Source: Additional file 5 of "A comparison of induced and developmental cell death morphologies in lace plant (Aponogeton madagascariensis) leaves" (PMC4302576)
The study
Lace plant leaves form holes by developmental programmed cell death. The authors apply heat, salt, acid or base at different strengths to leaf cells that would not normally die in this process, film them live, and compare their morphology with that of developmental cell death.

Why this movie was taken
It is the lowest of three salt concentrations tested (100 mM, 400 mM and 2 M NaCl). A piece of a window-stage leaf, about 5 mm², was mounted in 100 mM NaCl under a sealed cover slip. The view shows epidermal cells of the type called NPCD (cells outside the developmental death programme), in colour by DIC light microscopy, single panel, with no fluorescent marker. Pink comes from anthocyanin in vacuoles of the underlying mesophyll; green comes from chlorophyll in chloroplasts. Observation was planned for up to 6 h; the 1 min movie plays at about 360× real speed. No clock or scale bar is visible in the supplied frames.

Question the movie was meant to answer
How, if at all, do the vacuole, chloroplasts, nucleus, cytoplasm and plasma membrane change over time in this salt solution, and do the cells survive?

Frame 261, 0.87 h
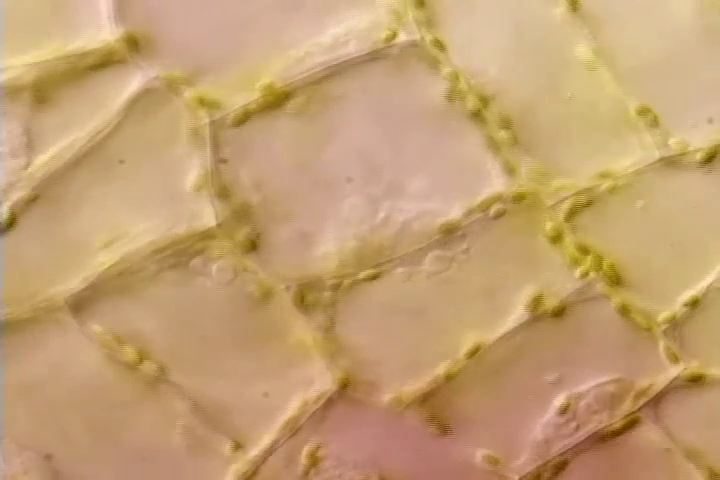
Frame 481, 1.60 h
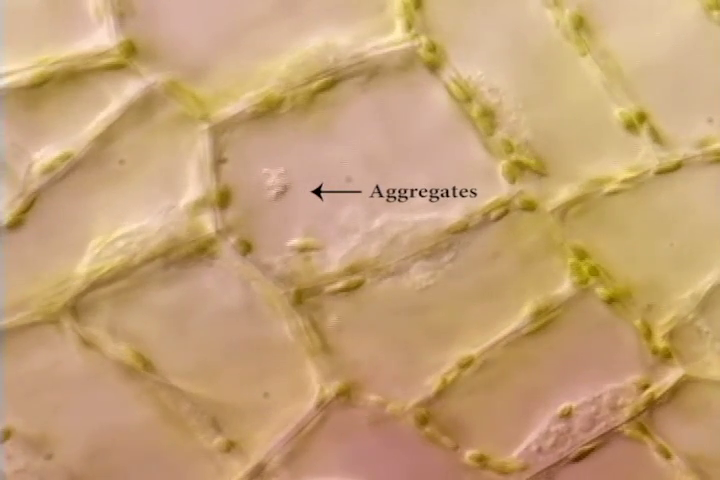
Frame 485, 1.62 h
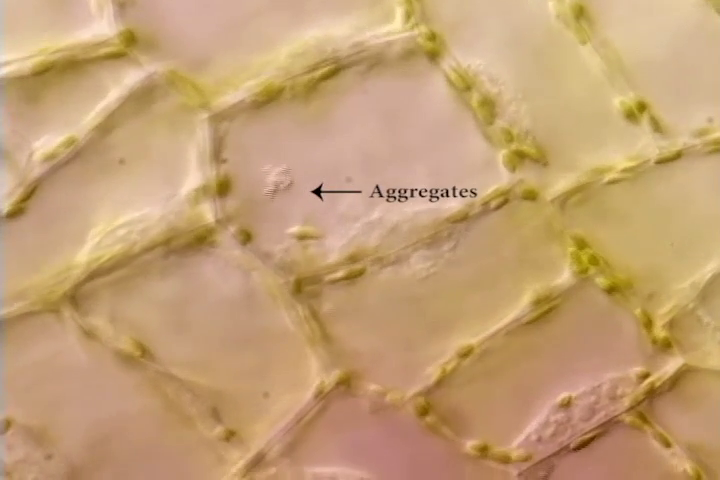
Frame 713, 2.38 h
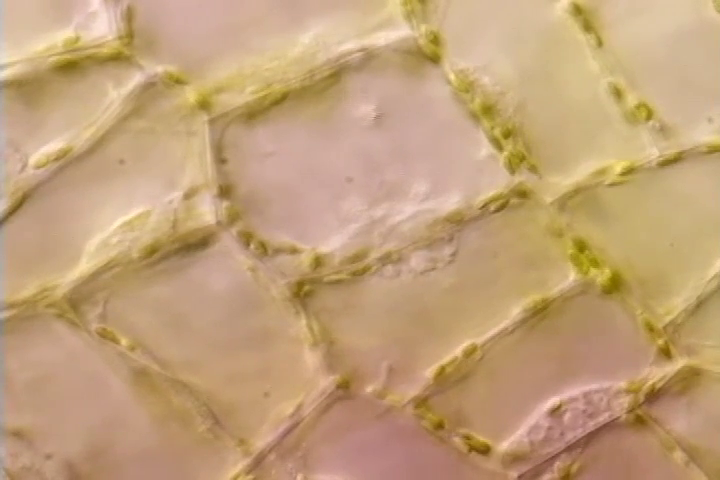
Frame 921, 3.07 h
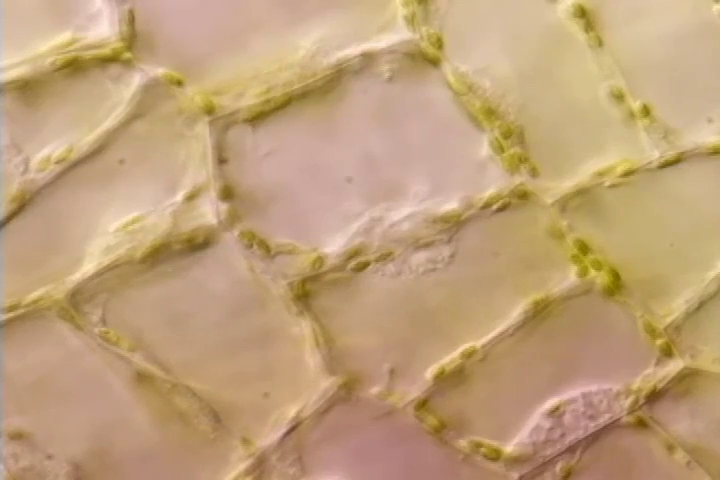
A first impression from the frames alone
Streaming fades together across the sheet, well before any visible breakdown. Seen: chloroplasts regroup along whole walls until about 1.45 h, then change less in every cell at about the same time and hardly move by 2.4 h. The vacuoles stay large and cytoplasm still lines the walls. Known: streaming in plants needs ATP and actin-myosin, and in lace plant developmental death it stops late, before collapse. Inference: a mild salt dose may switch transport off across the tissue by a shared cause (ion entry, calcium, energy supply, oxygen under the sealed cover slip) without starting collapse. Doubt: an edit or a playback change near 1.6 h could exaggerate the drop.

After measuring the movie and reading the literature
Salted leaf cells halt internal traffic together
In one filmed lace plant leaf piece in mild salt, movement along the walls of 13 of 13 measured neighbouring cell areas fell by more than half within minutes of each other, after almost 90 minutes of steady activity, and then faded out without visible collapse of the cells.

Plant cells stir their contents with myosin motors running on actin. In this leaf piece, kept in 100 mM salt under a sealed coverslip, that stirring stays vigorous for nearly an hour and a half (nominal time), then drops almost at once across the view. Two limits come first: this is one movie without a clock, and the cause was not measured.

The observation is sharper than first described. Frame-to-frame change is flat to frame 436, falls about threefold by frame 475, recovers slightly, then declines to a floor by about frame 720. In 13 of 13 cell territories the midpoint falls between frames 439 and 461, about four minutes; shared walls mean they are not fully independent. Most wall tiles agree, though a few lag to about frame 571.

The main worry was editing. The picture is re-centred at 484 and 931, after the steep fall. A changed playback rate is harder to exclude. Against it, an aggregate in one vacuole keeps its step size, 5.5 px before and 7-8 px after, and stays combed by eye, while combing on walls fades in 4 of 4 quadrants at frames 428-446. In its favour, the aggregate's shape changes less, vacuolar specks grow rarer, quiet vacuole areas change less, and the wall lag curve could be rescaled time. The early aggregate step may also be underestimated. I put a real arrest at about 80%.

None of the five other movies opened shows such a step. The water control and the 45 C movie still lose about half their motion, gradually. In 400 mM salt motion halves by about 50 min, and in 2 M it is low at the start. Earlier loss with more salt favours a salt effect, but with one movie per dose and plasmolysis confusing the signal.

Ion or calcium change is my first choice, at about 45%. Oxygen running out in the sealed mount would fit the plateau and shared switch, but not the controls. Cells keep their shape, so transport stops without visible collapse, as the first reader said; survival was not tested.

The paper contradicts itself: its Results report no change in streaming at 100 mM, its Discussion a dramatic slowing with calcium proposed. Figure 3 shows only start and end. The slowing is the authors' own; its timing, abruptness and near-synchrony are what is left as new. Raw timestamps, repeats and an oxygen-supplied mount would decide it.

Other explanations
1. Oxygen or energy exhaustion in the sealed mount, perhaps hastened by salt: about 20%. For: a plateau then a shared switch fits a reservoir running out; salt mounts were sealed with VALAP; tissue under a coverslip is prone to anoxia. Against: the sealed 45 C mount and the water control show no step. Oxygen was not measured.
2. Playback or frame-interval change, or frame blending, near frame 437: about 20%. For: Premiere editing and 1 min standardisation; lag curves, aggregate shape, specks and quiet-area change all slow together. Against: aggregate step and combing persist; midpoints differ by up to 22 frames between cells; motion partly rebounds; brightness trend does not slow (weak).
3. Handling, light or temperature change, or end of a mounting-induced burst: about 10%. For: synchrony; re-centring follows at 484. Against: no brightness step at 437.
4. Other, including early death: about 5%. Form is kept for hours, but viability was not tested.

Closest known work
Nearest, opened: PMC4302576, the source itself. Same: slowing at 100 mM NaCl, with a calcium suggestion. Left as new: the onset near 90 min, the abrupt step, the near-synchrony of 13 of 13 territories, and the partial rebound before arrest.
PMC3466136 (opened at 'streaming'): developmental death in the same plant; describes streaming stopping at tonoplast rupture. Here it stops with no rupture seen.
PMC5607966 (opened at selected passages): tissue under a coverslip is prone to anoxia; no streaming data.
PMC13596920 (abstract only): lidocaine reversibly slows streaming in Egeria leaves; similar readout, different agent.
PMC7154820 (abstract only): streaming in Vallisneria regulated by cytosolic Ca2+; a mechanism lead.
Eight searches found no synchronous salt-induced arrest; they cover open-access titles and abstracts only.

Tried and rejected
Splice at 484 as the cause: rejected, the steep fall is complete before it. Frozen frames: none across the fall. Drift as a clock: failed, the static label dominates registration at 391-481. Two aggregate trackers jumped to chloroplasts or stuck on the label and were discarded; the third was checked on its frames but favours short jumps. Peak combing in the aggregate box was contaminated by the arrow and not used; aggregate combing is therefore a visual judgement. Lag curves did not separate slowing from playback change. Movement near frames 960-975 coincides with a sideways shift of about 3.7 px and was not treated as biology.

